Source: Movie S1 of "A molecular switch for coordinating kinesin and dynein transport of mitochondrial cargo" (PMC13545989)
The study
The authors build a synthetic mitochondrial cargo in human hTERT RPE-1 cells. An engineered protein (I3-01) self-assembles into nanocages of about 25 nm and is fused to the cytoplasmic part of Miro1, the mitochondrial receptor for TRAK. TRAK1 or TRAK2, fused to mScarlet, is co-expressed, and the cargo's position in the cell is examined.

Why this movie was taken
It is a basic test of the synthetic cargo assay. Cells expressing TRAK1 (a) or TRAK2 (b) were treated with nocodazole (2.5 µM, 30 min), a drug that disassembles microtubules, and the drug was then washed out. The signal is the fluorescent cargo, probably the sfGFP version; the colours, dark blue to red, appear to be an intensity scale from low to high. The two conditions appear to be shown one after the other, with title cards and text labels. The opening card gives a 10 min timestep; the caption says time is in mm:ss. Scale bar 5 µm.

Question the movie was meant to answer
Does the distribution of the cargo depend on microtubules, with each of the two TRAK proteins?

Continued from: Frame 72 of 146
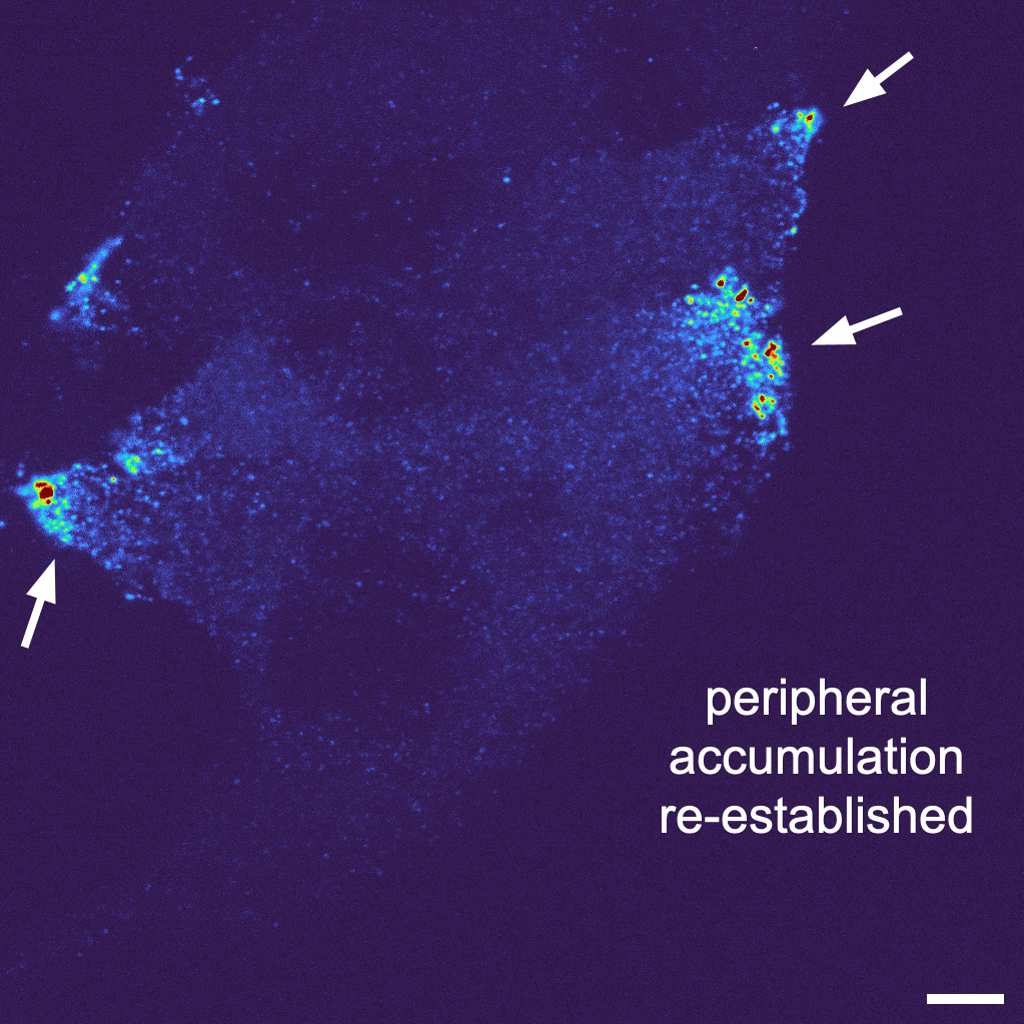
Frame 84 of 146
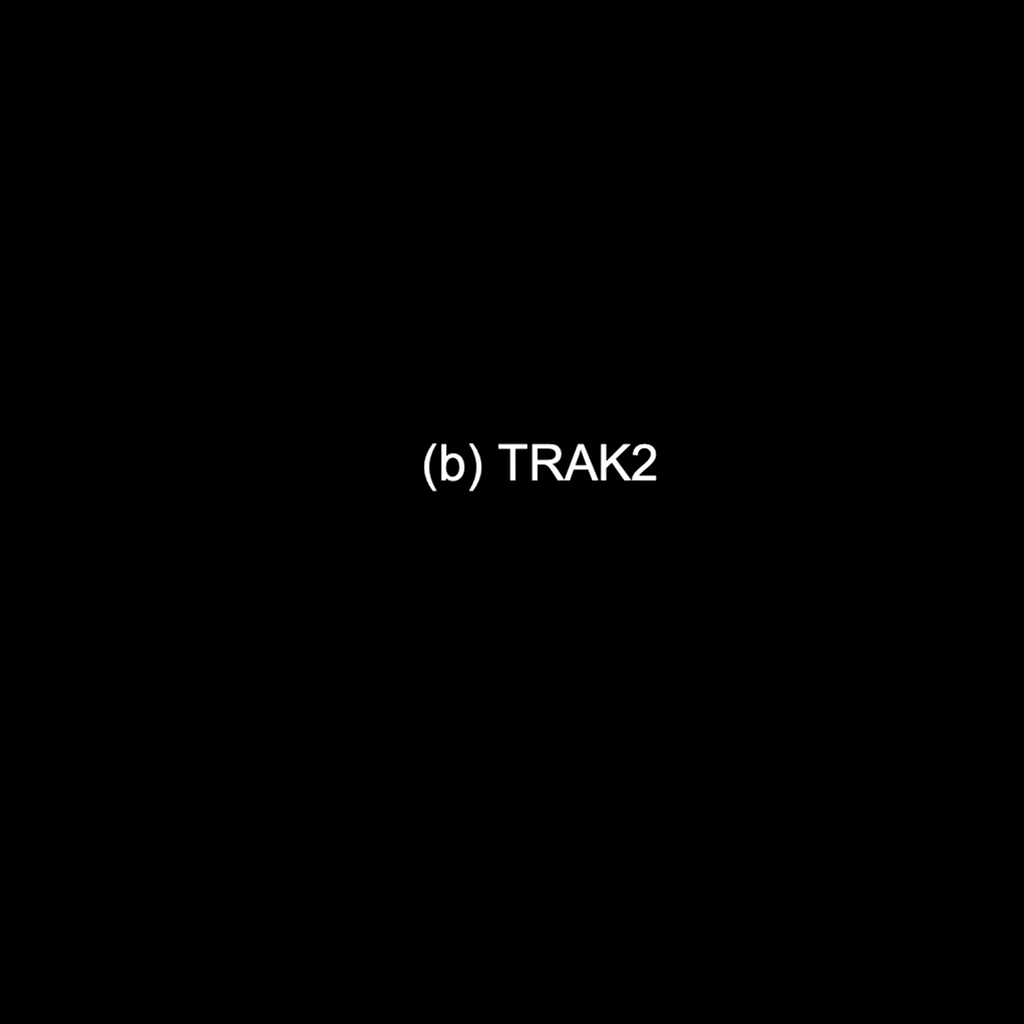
The system now changes its adaptor: the same Miro1 cages will carry TRAK2 instead of TRAK1. This is only the title card, so no TRAK2 cell or cargo is visible yet and its placement remains unknown.

Because cage and receptor stay the same, a different resting pattern would point to how TRAK2 engages motors, although expression level and cell shape also vary between cells. In other work, TRAK2 binds dynein-dynactin and can also bind kinesin-1, with neuronal data suggesting that a folded form disfavours kinesin. If dynein dominates here, cages should cluster beside the nucleus, near the centrosome, scatter when microtubules are lost and regather after washout. If kinesin-1 dominates, TRAK2 should reproduce TRAK1's loss and recovery at the cell margins. A central cluster that survives nocodazole would instead suggest aggregation or anchoring, or incomplete microtubule loss, which the beaded segments in the TRAK1 cell already hinted at.

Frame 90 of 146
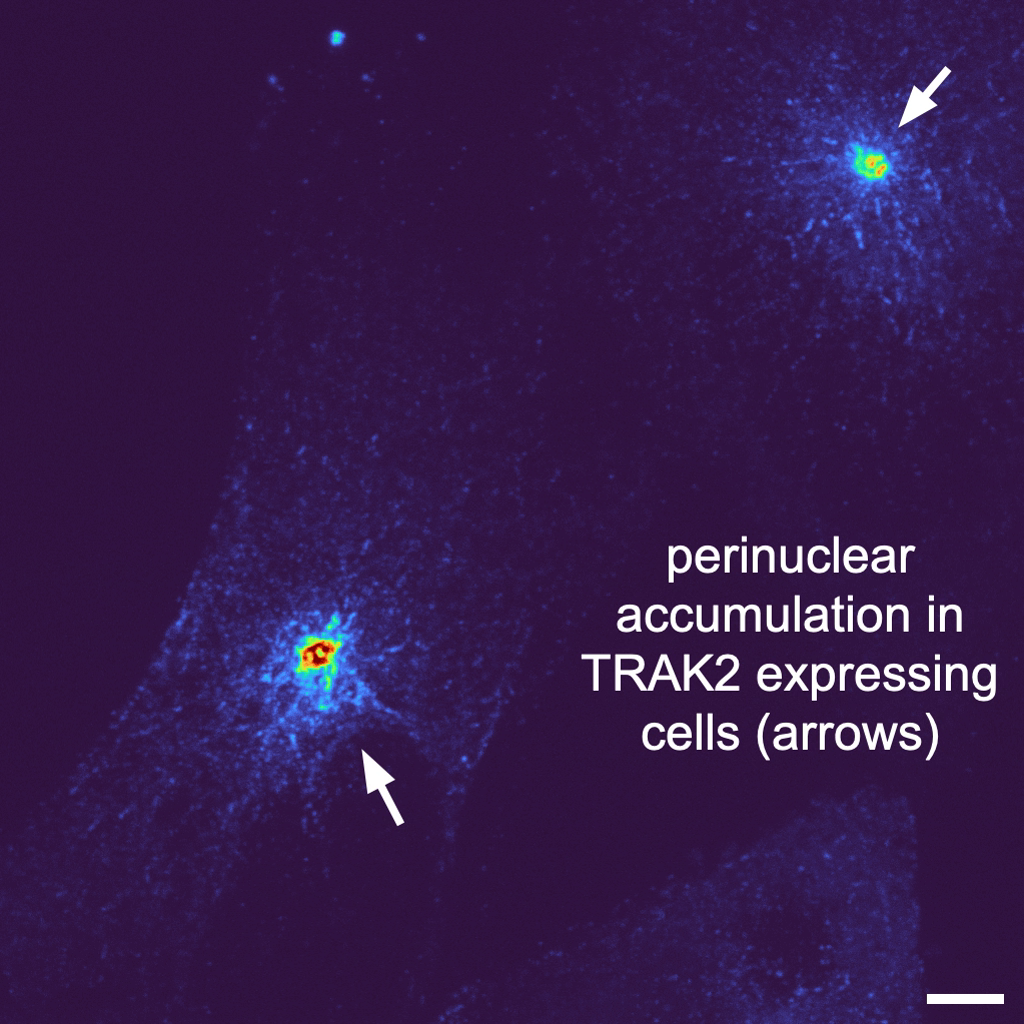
Swapping the adaptor reverses the cargo's destination: with TRAK2, dynein-dynactin probably dominates and gathers the cages at microtubule minus ends. In both arrowed cells, cages pack into a compact cluster about 2–3 µm across. In the lower cell it lies beside a dark, cage-poor area that is probably the nucleus, and the long margins lack TRAK1-like bands. Short streaks radiate from each cluster, as if cages lie along microtubules converging on the centrosome, though no centrosomal marker confirms this. In mouse fibroblasts too, overexpressed TRAK2 promotes minus-end-directed transport of mitochondria, whereas TRAK1 promotes the opposite [PMC8319186].

The bias is not absolute. Fainter puncta fill the cytoplasm, and a bright spot sits far from the cluster, probably at a cell tip. A third, dim cell has scattered puncta and no cluster, perhaps because it expresses little TRAK2.

Cell thickness alone would not make such compact foci, but an aggresome, where aggregates collect at the centrosome, could. No time is shown; this is presumably the pre-drug state, so microtubule dependence remains untested.

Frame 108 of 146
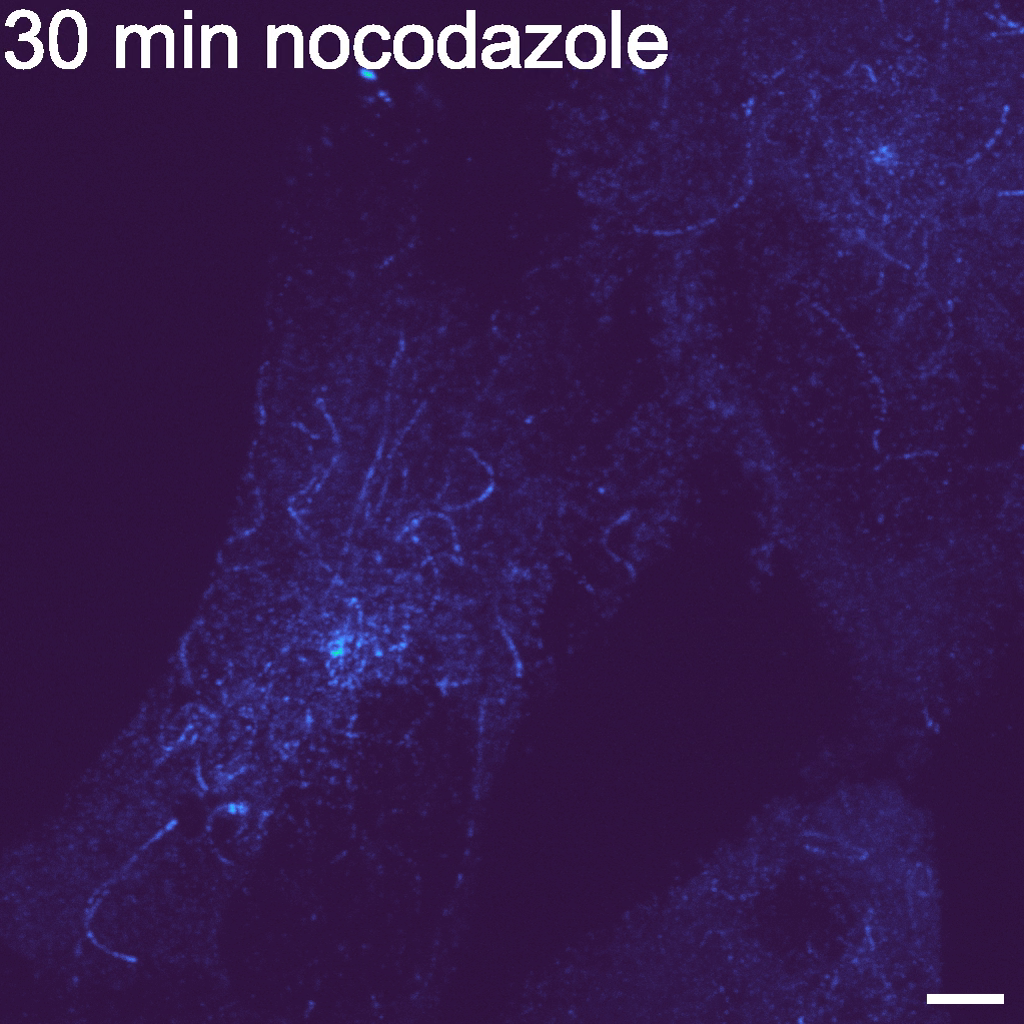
Dynein's hold on the TRAK2 cargo depends on microtubules: both central clusters, confirmed by the 0 min label as the pre-drug state, break up in nocodazole. By 10 min the radial streaks are gone; the upper cell's cluster has nearly dispersed, while the lower cell's has loosened into puncta. By 30 min only small foci remain, perhaps on short microtubule stubs at the centrosome. Such rapid loss argues against a stable aggresome. Dilution through the cytoplasm probably explains much of the dimming, though focus may contribute.

Cages then line long, curved, beaded filaments, some over 10 µm, prominent only after the clusters loosened. Released cages probably load onto surviving microtubules, through kinesin-1, dynein or TRAK2 itself; still images cannot distinguish these. The dim third cell shows such segments too, so its lack of a cluster need not mean TRAK2 is too scarce to link cages to tracks.

The distant tip spot persists, so not all cargo placement needs an intact array.

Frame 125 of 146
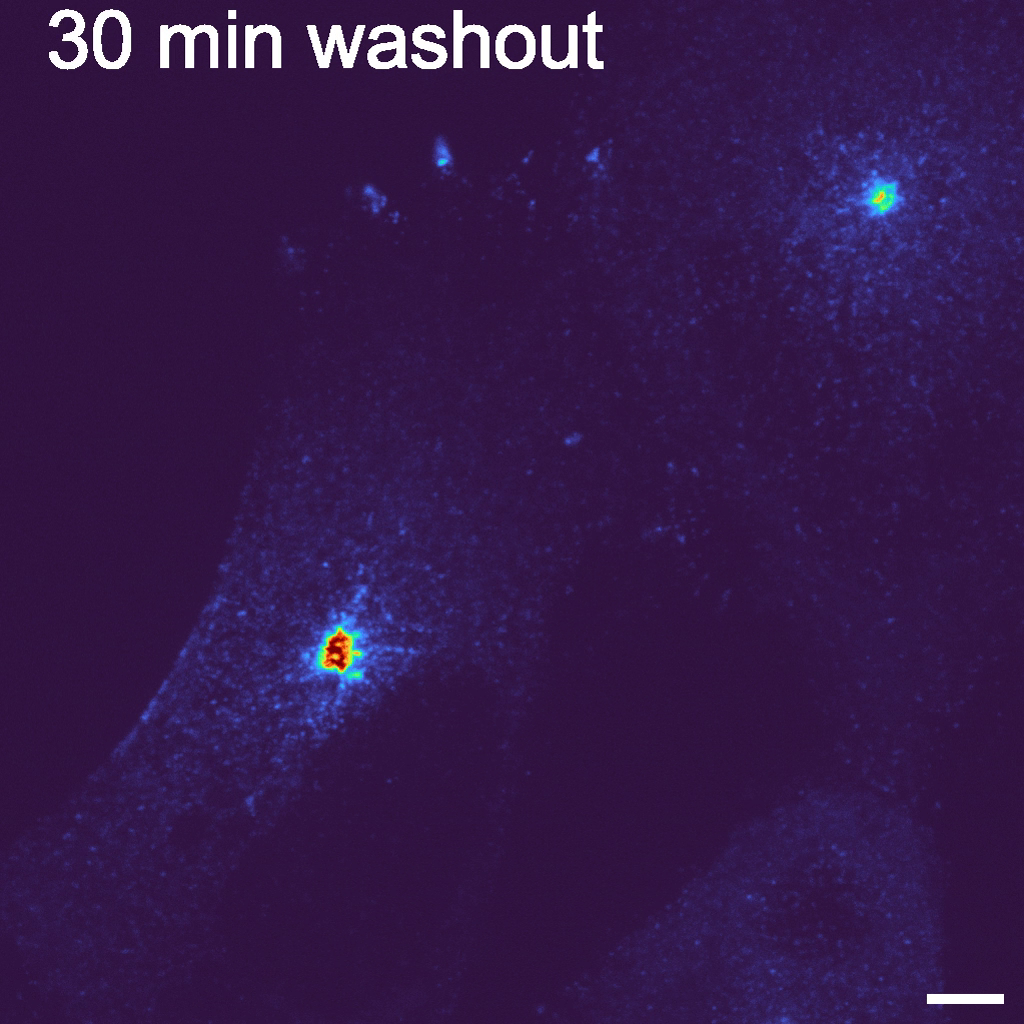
Dynein-dominated transport returns within 10 min of washout: by then TRAK2 cages have already repacked into a compact cluster in each of the two cells, with beaded lines converging on it. By 30 min the lower cell's cluster is as bright as before the drug, while the upper one has regained about two thirds. The lower cluster re-formed within about 1 µm of the residual focus that persisted in drug, so that focus probably marked the centrosome, from which microtubules regrow. The upper cluster starts about 2 µm from its residual focus and is 3 µm away by 30 min, perhaps because the centrosome or cell shifted.

The long beaded filaments break up by 10 min, only a few lasting to 20 min, and the cytoplasm dims as the clusters grow, as expected if existing cages moved inward. TRAK1 cages left similar segments for the margin, so the adaptor probably sets direction once tracks return.

Some TRAK2 cargo still goes elsewhere: several small patches now sit along the distant margin, where one spot dominated before, suggesting minority kinesin delivery or local retention. The dim third cell lost its segments without forming a cluster.

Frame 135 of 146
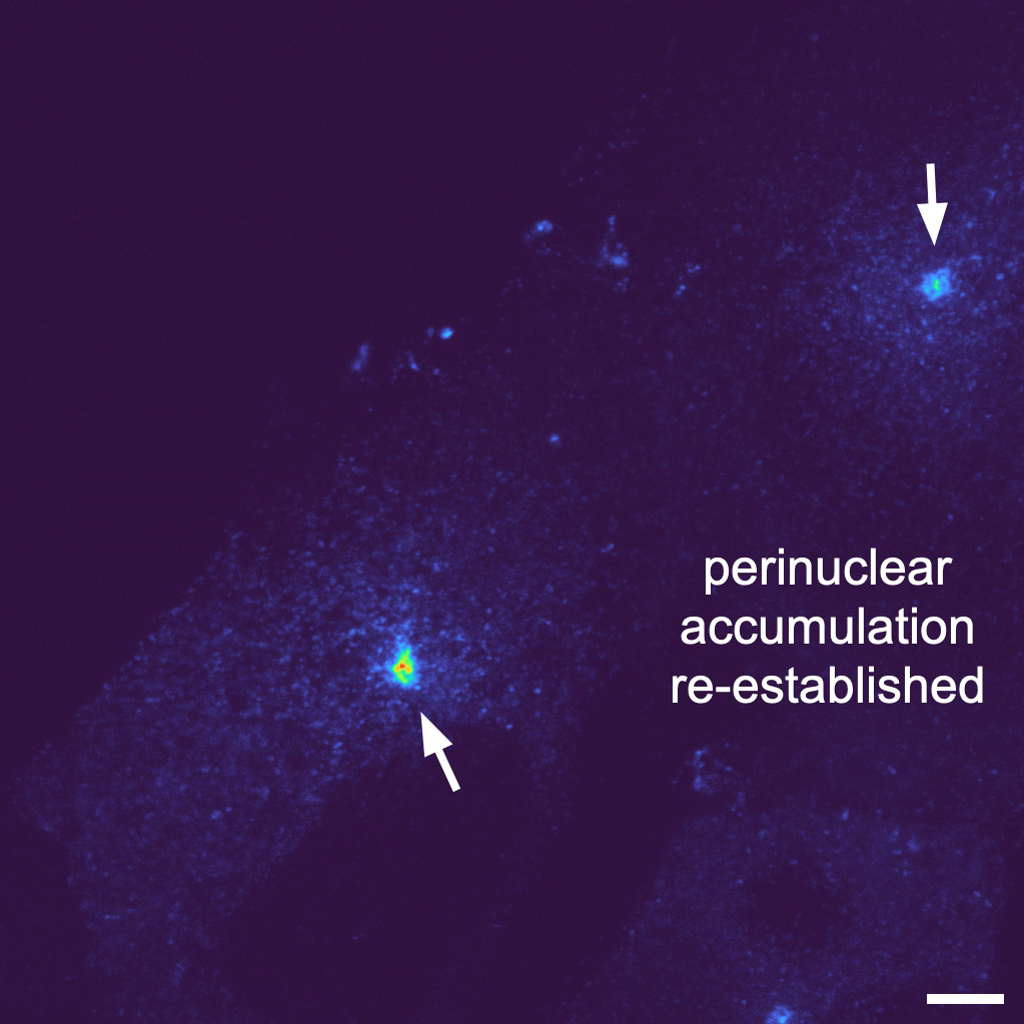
TRAK2 keeps an inward bias to two hours after washout, so dynein-dominated gathering is sustained once tracks return. Each compact cluster follows its moving cell: the upper one shifts about 7 µm and the lower about 4–5 µm, while the third cell moves much less, so this is not simply stage drift. Cages probably stay focused on a centrosome that repositions as the cells reshape and the far margin retracts.

The bias relaxes, however. The lower cluster is saturated until 50 min, drops clearly by 60 min and holds less than half its 30 min cargo by 100 min. The upper cluster declines more gradually, by more than a third over the period. The third cell, which has no cluster, dims by only about a fifth, so bleaching alone probably cannot explain the losses. The lower cell's surrounding cytoplasm keeps its brightness while that region widens, so some cages probably leave the cluster as regrowth matures and kinesin-1 or diffusion offsets dynein; focus may also contribute.

Patches persist at the retracting margin, and new ones come and go along the third cell's edge from 70 min, though some may belong to an overlapping neighbour. Peripheral placement with TRAK2 therefore remains a minority outcome, by kinesin delivery or local retention.

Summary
Each nanocage displays Miro1, which should recruit TRAK and, through it, motors, so the cargo's position reports which motor prevails on a polarised microtubule array. With TRAK1, cages began at blunt, protruding margins, suggesting that kinesin-1 dominates, with a diffuse interior zone in one cell. In nocodazole the marginal cargo first clumped, with more at one margin by 10 min. By 20 min the bands had broken up and two margins had lost about half of their bright cargo, while other cages lined short interior segments, probably drug-resistant microtubules. A marginal rim reappeared by 10 min of washout. By 20 min the blunt margin held about five times its pre-drug cargo and the interior had emptied. The outward bias lasted to 120 min, remodelling and partly relaxing as protrusions moved.

With TRAK2, cages began in compact perinuclear clusters with radiating streaks, suggesting that dynein gathers them near the centrosome. The clusters loosened by 10 min in drug and were small foci by 30 min, while cages lined long filaments. Clusters had re-formed by 10 min of washout and peaked in the next 10–30 min. They persisted, smaller and dimmer, to 120 min, and a minority of cargo stayed at the margins.

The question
Yes, in these few cells the main cargo distribution depends on microtubules with either TRAK. Each adaptor's own pattern broke up in drug and returned after washout: outward for TRAK1 (frames 27, 43, 60, 61, 72) and perinuclear for TRAK2 (frames 90, 108, 123, 125, 135). Opposite destinations for the same cage argue against cell shape or simple aggregation as the sole cause.

The answer is clearer for TRAK2, whose clusters nearly vanished, than for TRAK1, where the drug reduced cargo at some margins but one margin stayed above its pre-drug level in clumps. It is partial for mechanism. Neither microtubules nor motors are labelled, no vehicle or TRAK-free control is shown in this movie, and drug-induced shape changes may contribute. In the paper's second movie, photoactivated cargo in a cell without TRAK spread with little net drift over about two minutes, whereas TRAK1 cargo shifted roughly 8 µm toward the cell edge, which supports TRAK1-driven delivery. Marginal clumps and the TRAK2 tip spot survived the drug, so some placement may not need an intact array.

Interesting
1. Cages with either TRAK lined filaments in drug and left them after washout. Surviving microtubules may concentrate motor-bearing cages, or bind TRAK directly, as motor-independent diffusion of TRAK2 on microtubules suggests [PMC8319186]. I am fairly confident of the pattern but only moderately that these are microtubules. Image tubulin and its acetylation, and repeat with motor-binding TRAK mutants.

2. After washout TRAK1 overshot its pre-drug marginal accumulation, then partly relaxed; the TRAK2 clusters likewise peaked early and fell, the lower one by more than half. A freshly regrown radial array may favour whichever motor the adaptor prefers before the opposing motor, or a less ordered array, rebalances it. Confidence is low, since few cells are shown and focus or bleaching may contribute. Image microtubules and cages in three dimensions at second-scale intervals, with and without each motor.

3. TRAK1 cages favoured protruding margins over the long straight side, and one group advanced with an extending tip. Converging plus ends could target cargo there, much as mitochondria might supply energy to a leading edge. I am confident of the enrichment but not its cause. Image EB1 with a volume marker, and induce protrusions locally with photoactivatable Rac.

